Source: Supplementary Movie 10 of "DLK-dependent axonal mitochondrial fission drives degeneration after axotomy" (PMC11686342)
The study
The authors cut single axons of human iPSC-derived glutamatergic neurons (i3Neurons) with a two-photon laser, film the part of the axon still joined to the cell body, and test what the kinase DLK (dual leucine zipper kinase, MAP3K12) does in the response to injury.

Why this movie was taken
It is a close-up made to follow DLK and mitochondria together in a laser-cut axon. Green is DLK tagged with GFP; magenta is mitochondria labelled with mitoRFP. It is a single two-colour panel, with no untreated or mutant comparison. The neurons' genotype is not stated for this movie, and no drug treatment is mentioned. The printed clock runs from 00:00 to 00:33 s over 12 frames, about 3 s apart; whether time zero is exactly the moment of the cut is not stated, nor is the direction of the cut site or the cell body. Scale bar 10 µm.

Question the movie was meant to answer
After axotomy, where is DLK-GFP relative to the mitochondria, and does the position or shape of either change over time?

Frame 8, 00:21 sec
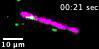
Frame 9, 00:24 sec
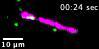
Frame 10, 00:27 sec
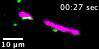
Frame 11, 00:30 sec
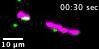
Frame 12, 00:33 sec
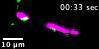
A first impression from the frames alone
Both far mitochondrial ends reverse as the link breaks, and the gap then opens with slowing speed, like the release of a stretched element. Seen: both outer tips creep inward until 00:24. In the interval when the narrowing empties (00:24-00:27), the bulbous mass moves outward by about 1 µm, the row's inner tip retreats by about 2.5-3 µm, and the row's far tip also moves outward by about 1 µm. The gap then goes from roughly 2 to 5.5-6, 8 and 8-9 µm, slowing each time. Inference: independent motors need not reverse both ends together or decelerate this way. A tensioned connection (a shared tubule, tether or cytoskeletal link) that held the groups together and then failed would do both. On this reading the separation is tearing or release under load, not necessarily regulated fission. There is only one event, sampled every 3 s.

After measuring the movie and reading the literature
Mitochondrial pieces spring apart as link breaks
In one event in one cut human axon, two joined mitochondrial pieces both moved apart in the same interval that their thin link vanished, as if a pull had been released; none of five splits measured in other movies showed both pieces doing this, and the cause was not tested.

First, the limits. This is one event in one movie. In five other splits (Movies 1, 11 and 13) no pair of outer ends reversed outward together, although those were filmed every 5 s and a brief rebound could be missed. Tension was not measured, and the tests that would show it (fast imaging, DRP1 loss, motor or microtubule perturbation, an axon label) are not available here.

Cutting a human axon makes its long mitochondria shorten and divide. This close-up follows one such train with DLK-GFP at its narrow point. The reader noticed that when the narrow point empties, both outer ends stop moving inward and move outward. That is in the pixels. Between frames 9 and 10 the left mass moves outward by about 1 µm and the row's far tip by about 1.2 µm. The row moves 4.25 px beside the break, 3.25 px in its middle and about 2.3 px at its far end, while the mass goes 2.25-2.5 px the other way, carrying its DLK cluster. The gap opens in steps of about 5, 1.6 and 1.1 µm. Drift cannot move two pieces in opposite directions, and the brightness signal and the printed Fig. 2a panels agree despite the heavy compression.

Release of tension explains the combination best, at about even odds. Several measurements weaken it. The far half of the row had jumped inward by the same amount one frame earlier, so its rebound largely restores its frame-8 position. A gap of similar width at frames 6-7 closed again without recoil. Slowing gaps are ordinary in the other movies, and one-sided shifts of about 0.5 µm occur there without a two-sided release. The adjacent DLK punctum that stays still argues against recoil of the whole axon only if it lies in the same axon.

Timing is unsafe: Fig. 2a labels what match frames 1, 5, 9 and 12 as 0, 3, 6 and 9 s, whereas the movie clock reads 0, 12, 24 and 33 s.

Tearing in place of regulated fission is not supported. The paper finds that the fission needs DRP1 and DLK, and force-driven fission elsewhere still needs DRP1/MFF. The source prints this event and comments only on where DLK sits. What is left as new is one apparent two-sided recoil at a DLK-marked split; its cause is untested.

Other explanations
1. Local retraction or rounding of each daughter after ordinary fission, plus positional jitter (28%). For: all five other splits can be read this way, and the far tip jumped inward one frame before. Against: rounding about a fixed centre does not move outer tips outward, and the mass, its DLK cluster and the row's waist all translate outward.
2. Independent motors pulling the pieces apart (11%). For: about 0.4 µm/s for the mass is possible if the movie clock is right. Against: simultaneous onset, slowing, graded motion; with Fig. 2a timing the gap would open at about 5-6 µm/s, too fast for motors (established knowledge).
3. Recoil or beading of the axon carrying the mitochondria (8%). For: there is no axon label to exclude it. Against: the adjacent punctum does not move with the row, but it may lie in another neurite.
4. Focus, drift, compression or frame-order effect (3%). Against: opposite motions, agreement in luma and green, and the printed Fig. 2a.

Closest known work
Nearest opened: PMC10998583 (passages). Tensile force draws out a thin mitochondrial tubule that divides with DRP1/MFF; an undivided tubule can retract into the body. Same: a thin link under pull that disconnects. Differs: cultured cell lines and an optogenetic pull, no axotomy, and no recoil of both daughters in the passages read. It cites Mahecic 2021 (Cell Rep.) on membrane tension and fission; that paper was not found or opened.
PMC13627768 (review, passages opened): calcium can cause rapid pearling, possibly without the canonical fission machinery; an alternative source of tension after calcium entry. No break or recoil in the passages read.
PMC6013701 (abstract opening only): rod-like mitochondria shorten during retrograde transport; no fission.
PMC8209475 (abstract opening only): axotomy causes DRP1-dependent fragmentation; no mechanics.
PMC11686342 (source, opened): the fission, not the recoil.
Left as new: one apparent two-sided recoil at a DLK-marked split in an injured axon.

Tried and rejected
- Block-edge artefact as sole cause: rejected; luma and printed Fig. 2a show the same displacement.
- Whole-field drift: rejected by opposite motions and the stationary top punctum.
- Slowing gap as evidence for release: rejected as non-specific. In Movie 1 the gap near x = 340 opens 2.8, 7.1, 9.7, 13.9, 15.3, 16.2 px with no two-sided reversal.
- Repeat elsewhere: 0 of 5 splits with two-sided reversal. One-sided shifts found: Movie 13, right end 462.1→465.3 px over 4 frames after the split while the left end kept moving inward; Movie 1, one fragment near x 550-565 shifted outward about 0.5 µm with no new split. These show that shifts of 0.5 µm occur without a two-sided release.
- DLK KO movie (12): 1,626 frame-to-frame end displacements, mean -0.05, SD 1.4 px, 5th-95th percentile -1.8 to +1.6 px at 172 px per 25 µm (within about 0.27 µm). Noise estimate only, from another magnification and frame rate, including whole-axon drift.
- Exponential fit: not attempted, three gap steps are too few.

